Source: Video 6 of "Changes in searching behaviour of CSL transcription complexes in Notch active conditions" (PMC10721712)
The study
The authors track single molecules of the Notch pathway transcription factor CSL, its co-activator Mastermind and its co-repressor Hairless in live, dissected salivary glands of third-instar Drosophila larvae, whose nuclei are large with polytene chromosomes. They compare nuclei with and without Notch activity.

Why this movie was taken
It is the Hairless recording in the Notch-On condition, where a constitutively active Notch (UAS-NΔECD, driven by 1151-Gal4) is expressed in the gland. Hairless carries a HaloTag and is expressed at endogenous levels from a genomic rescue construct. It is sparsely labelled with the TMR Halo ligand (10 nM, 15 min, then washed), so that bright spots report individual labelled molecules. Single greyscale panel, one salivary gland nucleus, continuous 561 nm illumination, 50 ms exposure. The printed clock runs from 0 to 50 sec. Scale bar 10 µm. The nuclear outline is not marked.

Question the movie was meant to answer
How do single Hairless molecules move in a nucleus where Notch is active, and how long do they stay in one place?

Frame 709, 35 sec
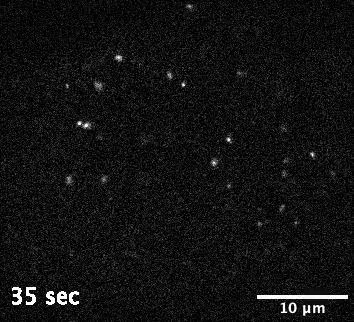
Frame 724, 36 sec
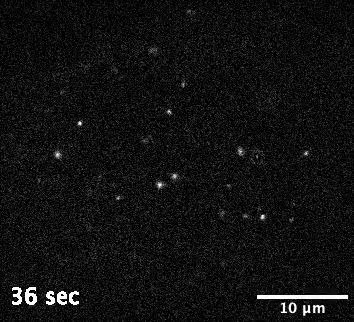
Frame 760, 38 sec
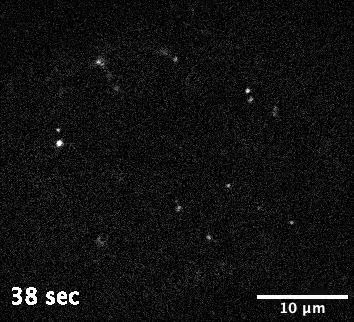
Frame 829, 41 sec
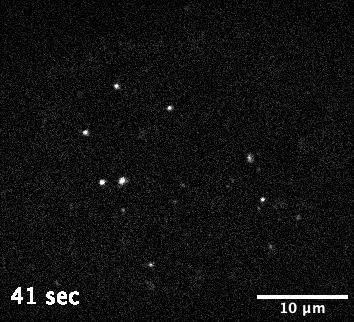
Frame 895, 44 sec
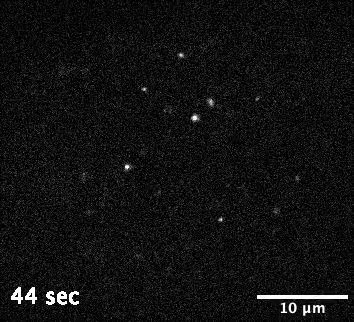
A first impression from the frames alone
One dim Hairless site appears occupied for about 16 seconds without moving. Seen: a dim compact signal sits at the same place in most sampled frames from 34 to 48 sec. The notes follow it to 50 sec within about 0.1 µm, although it is near noise in some frames and I cannot make it out clearly in the final contact-sheet frame. Established: earlier recovery measurements quoted in the summary put bound Hairless at about 0.5-2 sec in Notch-Off nuclei. Inference: this may be a rare, very stable repressor complex, rapid serial binding at one site, or an immobile fluorescent contaminant.

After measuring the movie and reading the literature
One Hairless spot stays put sixteen seconds
In one fly nucleus, one labelled spot of the repressor Hairless appeared suddenly and stayed at the same place for at least the last 16 seconds of the movie, halving in brightness after about 7 seconds; it is the only spot among 603 here to last over 10 seconds, but similar long-lasting spots are common in movies of partner proteins and histone, and whether it sits on DNA is untested.

The cause cannot be settled from this movie. No dark-interval recording, no gland without HaloTag, no binding mutant and no second Hairless movie is available.

What is seen is solid. Hairless is the co-repressor that partners the DNA-binding protein CSL, and it usually holds chromatin only briefly. One site in this Notch-active nucleus was empty for 34 s, lit up within about 0.2 s, and stayed lit in all 160 sampled frames to the end. The fitted centre spans about 0.06 µm. Tracking gives 16.0 s with no gaps and a tracking-free test ranks the place first at 16.1 s. The first reader's "dim" holds only late: the spot was brighter for about 7 s and then halved, 44.9 to 22.3 grey levels, at unchanged width.

It is the longest of 603 tracks and the only one over 10 s. Still, the tail of the other tracks gives an 8% chance of such an event, so a separate stable class is not shown. In the four other movies, four to nine spots each last about 16 s or more.

The likeliest reading, about 70%, is a real Hairless complex held on chromatin. It arrives mid-movie inside the nucleus, where most immobile spots lie (198 in, 12 out). Against this, spots immobile outside the nucleus reach 5 s as often (2 of 12 against 19 of 198), so a stuck dye keeps about 20%. Serial binding is disfavoured by the absence of gaps, though swaps faster than 100 ms are invisible.

The halving does not prove two molecules. Histone, labelled far more sparsely, halves in 2 of 29 long tracks, against 1 of 19 here. Brightness of sharp immobile spots is too spread to define one dye. A spot beside the site at the step could be a departing molecule, but chance neighbours occur in 51 of 779 windows and this one is too bright.

The source paper gives Hairless fractions (8% and 18% bound), maps and angles, and no dwell times; all its figures were opened. The nearest paper opened, on the same gland, reports mean Hairless residence near 0.5-2 s without Notch activity and CSL residence of 10-15 s at a Notch target with it. Human RBPJ has 0.9 s and 277 s classes. A rare long Hairless event is therefore expected in kind. What remains new is one traced example, so interest is low.

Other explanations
1. Immobile contaminant or stuck dye, about 20%. For: immobile spots of at least 5 s also lie outside nuclear masks in all five movies (2, 16, 1, 4, 3). Against: empty for 34 s, abrupt arrival, inside the nucleus.
2. Rapid serial binding at one site, about 8%. Against: 0 of 160 background frames, centre fixed within 0.06 µm. Swaps under 100 ms not excluded.
3. Noise, duplicate frames or tracking artefact, under 2%.
Cause of the halving:
4. One dye changing state (dimming), about 55%. For: halving (ratio 0.40-0.60) is equally frequent in all movies: Hairless 1 of 19, CSL On 6 of 74, CSL Off 4 of 62, Mam 2 of 26, and H2AV, labelled 1000-fold more sparsely, 2 of 29. Limit: H2AV used 10 ms exposure, and a nucleosome may hold two H2AV.
5. Two dyes, one lost, about 30%. For: ratio 0.50 at fixed width. Against: the H2AV result above; and brightness of in-focus immobile spots has no clear one-dye unit (n=47, median 537, quartiles 313 and 1080; 20 of 47 over 600), so the late level (about 390-650) and early level (870-1420) both fall within the single-spot range.
6. Focus or other, about 15%. Against: width unchanged; one co-existing immobile spot does not dim at 41 s.
7. One molecule seen leaving: a spot appears about 5 px away at frame 821, but neighbours occur by chance in 51 of 779 windows (6.5%) and this one is brighter than the light lost. Not claimed.

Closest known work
Nearest: PMC5855320 (opened, passages), same gland. Hairless-GFP FRAP residence similar to CSL's 0.5-2 s, under 20% bound, Notch-Off; CSL at E(spl)-C in Notch-On 10-15 s; Hairless recruitment there rises in Notch-On. Same: short mean dwell, and long dwell of the partner. Differs: bulk Hairless data, no single Hairless event in passages read.
PMC11787368 (opened, passages): human RBPJ single molecules, unspecific 0.9 s and specific 277 s. Same: short and long classes. Differs: DNA-binding partner, human cells, dark-interval imaging.
PMC10721712 (source, opened): Hairless fractions only.
PMC4942083 (not opened, abstract): Su(H)-Hairless structure. Searches on Hairless live residence, self-association and co-repressor tracking gave nothing closer.
Left as new: a single traced Hairless spot lasting at least 16 s with a halving; one example of expected behaviour.

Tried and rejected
Duplicate or spliced frames: none. Global brightness: frame means 17.7-18.9 in the sampled values. Focus change at the step: width constant. Halving as evidence of two dyes: weakened, same rate in H2AV. Brightness as a one-dye ruler: rejected, spread too wide. A distinct long-lived class: not shown, 8% chance under the exponential tail. Uniqueness across movies: rejected. Departure at the step: compatible with chance. Shorter dwell of Hairless than CSL (1 versus 25-26 tracks of at least 10 s): not claimed; one movie each with different density and brightness.

